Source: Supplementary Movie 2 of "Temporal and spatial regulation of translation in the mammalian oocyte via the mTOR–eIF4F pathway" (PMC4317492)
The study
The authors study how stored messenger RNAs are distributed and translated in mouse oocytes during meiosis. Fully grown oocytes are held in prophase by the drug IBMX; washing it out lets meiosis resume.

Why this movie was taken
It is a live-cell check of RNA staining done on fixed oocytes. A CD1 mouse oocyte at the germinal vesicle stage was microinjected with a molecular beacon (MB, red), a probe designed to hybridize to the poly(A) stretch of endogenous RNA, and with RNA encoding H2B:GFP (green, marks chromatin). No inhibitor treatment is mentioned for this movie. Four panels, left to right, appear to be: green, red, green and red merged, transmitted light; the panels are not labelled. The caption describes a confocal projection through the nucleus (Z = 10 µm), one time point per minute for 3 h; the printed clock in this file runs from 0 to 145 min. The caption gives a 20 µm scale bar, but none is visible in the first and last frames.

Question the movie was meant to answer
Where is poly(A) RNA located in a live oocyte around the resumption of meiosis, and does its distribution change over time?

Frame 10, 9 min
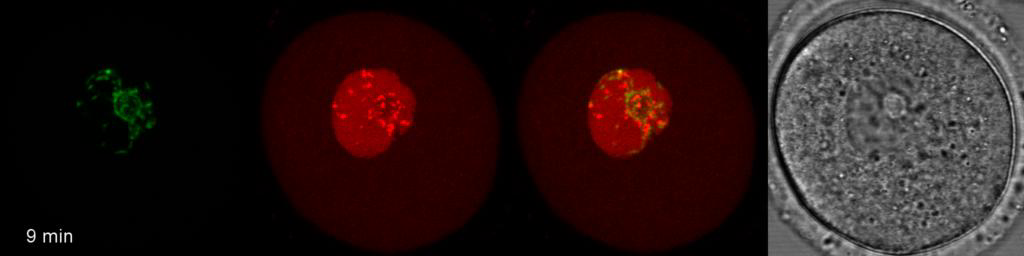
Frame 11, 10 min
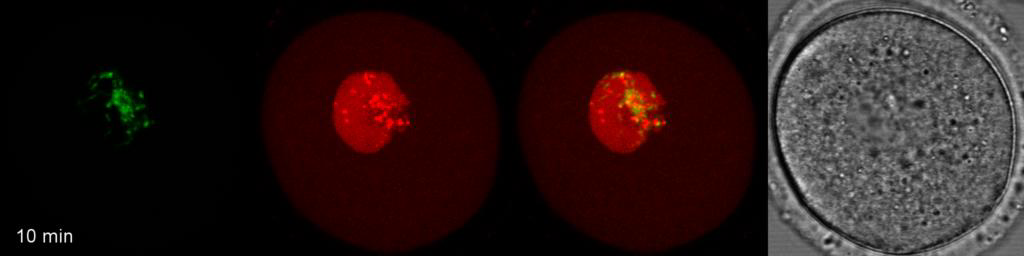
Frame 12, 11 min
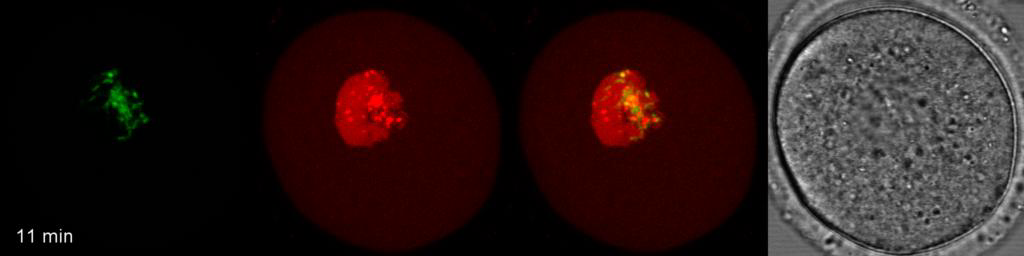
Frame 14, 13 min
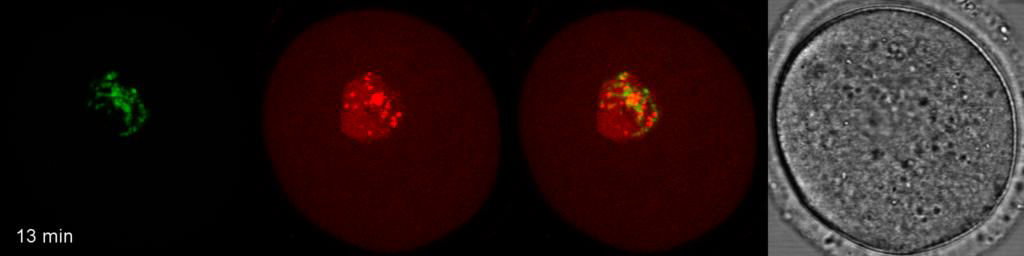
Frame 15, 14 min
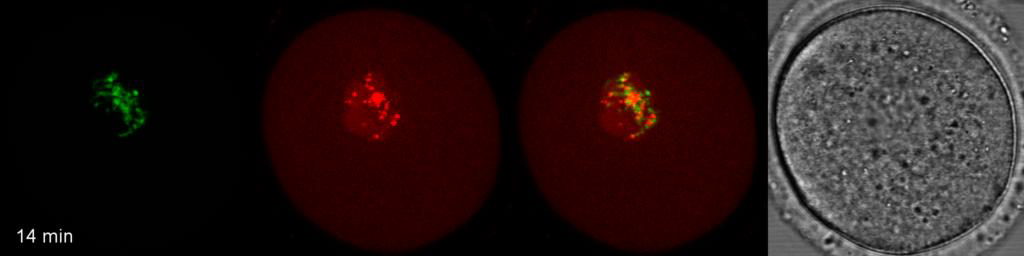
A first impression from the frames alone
Nucleolus loss is followed within a minute or two by one large beacon body beside the collapsed chromatin. Seen: at 9 min the beacon shows many small foci around a weak nucleolar area. At 10 min the nucleolus is almost gone in transmitted light and the foci crowd together. At 11 min one body about 4 µm across stands among the collapsed chromatin, and it stays there while the soluble nuclear beacon drains at 13-14 min. A beacon-poor patch persists next to it at 11-12 min, so the body lies at the edge of the former nucleolus rather than filling it. Inference: speckle-like RNA droplets may fuse once the nucleolus and its chromatin shell stop separating them, or released nucleolar components may seed a new condensate. Forming a larger condensate just before the nucleus comes apart is unexpected, because mitotic kinases usually dissolve such bodies. Aggregated probe, or a body entering the slab from another depth, is possible.

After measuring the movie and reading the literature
RNA probe dots gather where the nucleolus collapses
In one mouse egg, as the nucleus opened and its nucleolus vanished, small dots of an RNA-binding probe around the nucleolus gave way within one to two minutes to a single body about 4 micrometres wide, which sat on a bright remnant seen in transmitted light and shrank over the next 15 minutes.

This rests on one event in one filmed oocyte. The decisive tests (scrambled beacon, nucleolar marker, full-depth and faster imaging, more cells) cannot be run from the file, and the paper's second beacon oocyte shows no such body at its one post-breakdown time point.

What is seen. A fully grown mouse oocyte holds many small poly(A)-probe foci around its nucleolus, about 1.2-2.2 µm wide until 9 min. At 10 min a feature of about 3.8 µm stands at the site, and 4.3 µm at 11 min (scale approximate). No comparable body is visible in the slab earlier. The observation is confirmed, one frame earlier than stated.

It belongs to nuclear breakdown itself. Between 9 and 10 min the already shrinking nucleolar outline disappears and the chromatin ring falls inwards. In the same minute the adjacent nuclear lobe loses beacon, while the far side stays bright until 13-14 min. The reader's contrast with dissolution by mitotic kinases therefore loses force. The body outlasts the soluble pool and shrinks to about half its width by 23 min.

The likeliest cause is gathering of existing foci. Foci nearby become fewer and signal concentrates centrally, while the local-background excess within 22 px stays in its earlier range. Two cruder measures do rise, so some recruitment is possible. Fusion is not resolved, the core is saturated, and the projection type is unstated.

A bright transmitted-light spot lies at the body. Tracked with it, the spot exceeds all cytoplasmic and nuclear-zone controls and 9-12 other foci in averages up to 25 min. At a fixed site it was lost after 14 min, and the tracked test came afterwards. It may be the nucleolar remnant, or the dense body itself.

Entry from another depth is less likely, as other clusters and total green are steady, but not excluded. Whether the body is RNA is untested; RNase-sensitive FISH supports the earlier foci only.

The source paper reports poly(A) signal near chromosomes, not this event. The nearest paper opened describes fusing poly(A) domains in growing oocytes; chromatin collapse at the former nucleolus and a persisting karyosphere are also known. What remains new is one filmed combination of these at breakdown: a modest lead that needs repeating with controls.

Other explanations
1. Body already present and carried into the slab from another depth: about 15%. For: 10 µm slab, nucleus about 27 µm, chromatin and envelope moving. Against: grows in place f10-12, nearby foci drop in number together, other clusters and total green steady. Only a full stack would exclude it.
2. New recruitment of beacon to released or unmasked nucleolar material: about 17%. For: coincidence with the refractile spot and two rising mass measures. Against: local-background excess within 22 px does not rise; the nucleolus was beacon-poor before.
3. Probe aggregation rather than RNA: about 5% as a separate cause of formation, but as to composition it overlaps with all the above and is untested. For: 2'-O-methyl U20 probe stated at 20 µg/µl, possibly in large excess over poly(A) RNA (inference); no scrambled control in the passages read. Against: RNase-sensitive fixed FISH shows foci around the nucleolus before breakdown, though not this body.
4. Saturation, compression or display: under 3%. The body persists over 10 frames and passes a size test no earlier site passes.

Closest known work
Nearest: PMC9616507 (opened, passages). Nuclear poly(A) domains in growing mouse oocytes are liquid-like and fuse; poly(A) condensates merge into a few large dots when transcription is inhibited; poly(A) is more diffuse in fully grown oocytes and spreads to the cytoplasm in meiosis. Same: poly(A) condensates that merge in a mouse oocyte nucleus. Left as new: one filmed case of a large probe body appearing at breakdown of a fully grown oocyte, where the nucleolus collapses.
PMC9424315 (opened, passages): SRSF2 droplets collide and coalesce in oocyte nuclei under cytoplasmic forces. Differs: prophase, speckle marker; no breakdown event in the passages read.
PMC4016838 (opened, passages): nuclear area shrinks 12.4% before breakdown in SN oocytes and chromatin abruptly condenses where the nucleolus was. Same: the collapse. Differs: no RNA.
PMC11503394 (opened, passages): review; karyosphere stays recognisable for some time after breakdown. Same: remnant. Differs: no poly(A) body.
PMC12199313 (opened, passages): PABPN1 disperses at breakdown. Differs: no transient body.
PMC11982682 (opened, passages): speckles aggregate from NSN to SN. Differs: earlier stage.
PMC8082495, PMC9194678, PMC4921027 (searched inside): nothing on this event found.

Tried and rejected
Earlier presence of the body: no equally large site in f1-10 within the slab. Wholesale Z shift: not seen in green total or in two other clusters. Repeated frames: none. Saturation as sole cause: rejected by size and persistence. Strict mass conservation: not established, since one measure is flat and two rise. Excess growth after f14: follows the falling baseline, not read as recruitment. Refractile spot: at a fixed site it falls to the 93rd percentile in f15-20 and the 13th in f21-28, and single frames range from 63 to 100; the fixed site misses a body that drifts several px, and tracking restores it. The tracked version was devised after the fixed one failed, and both after seeing the images.

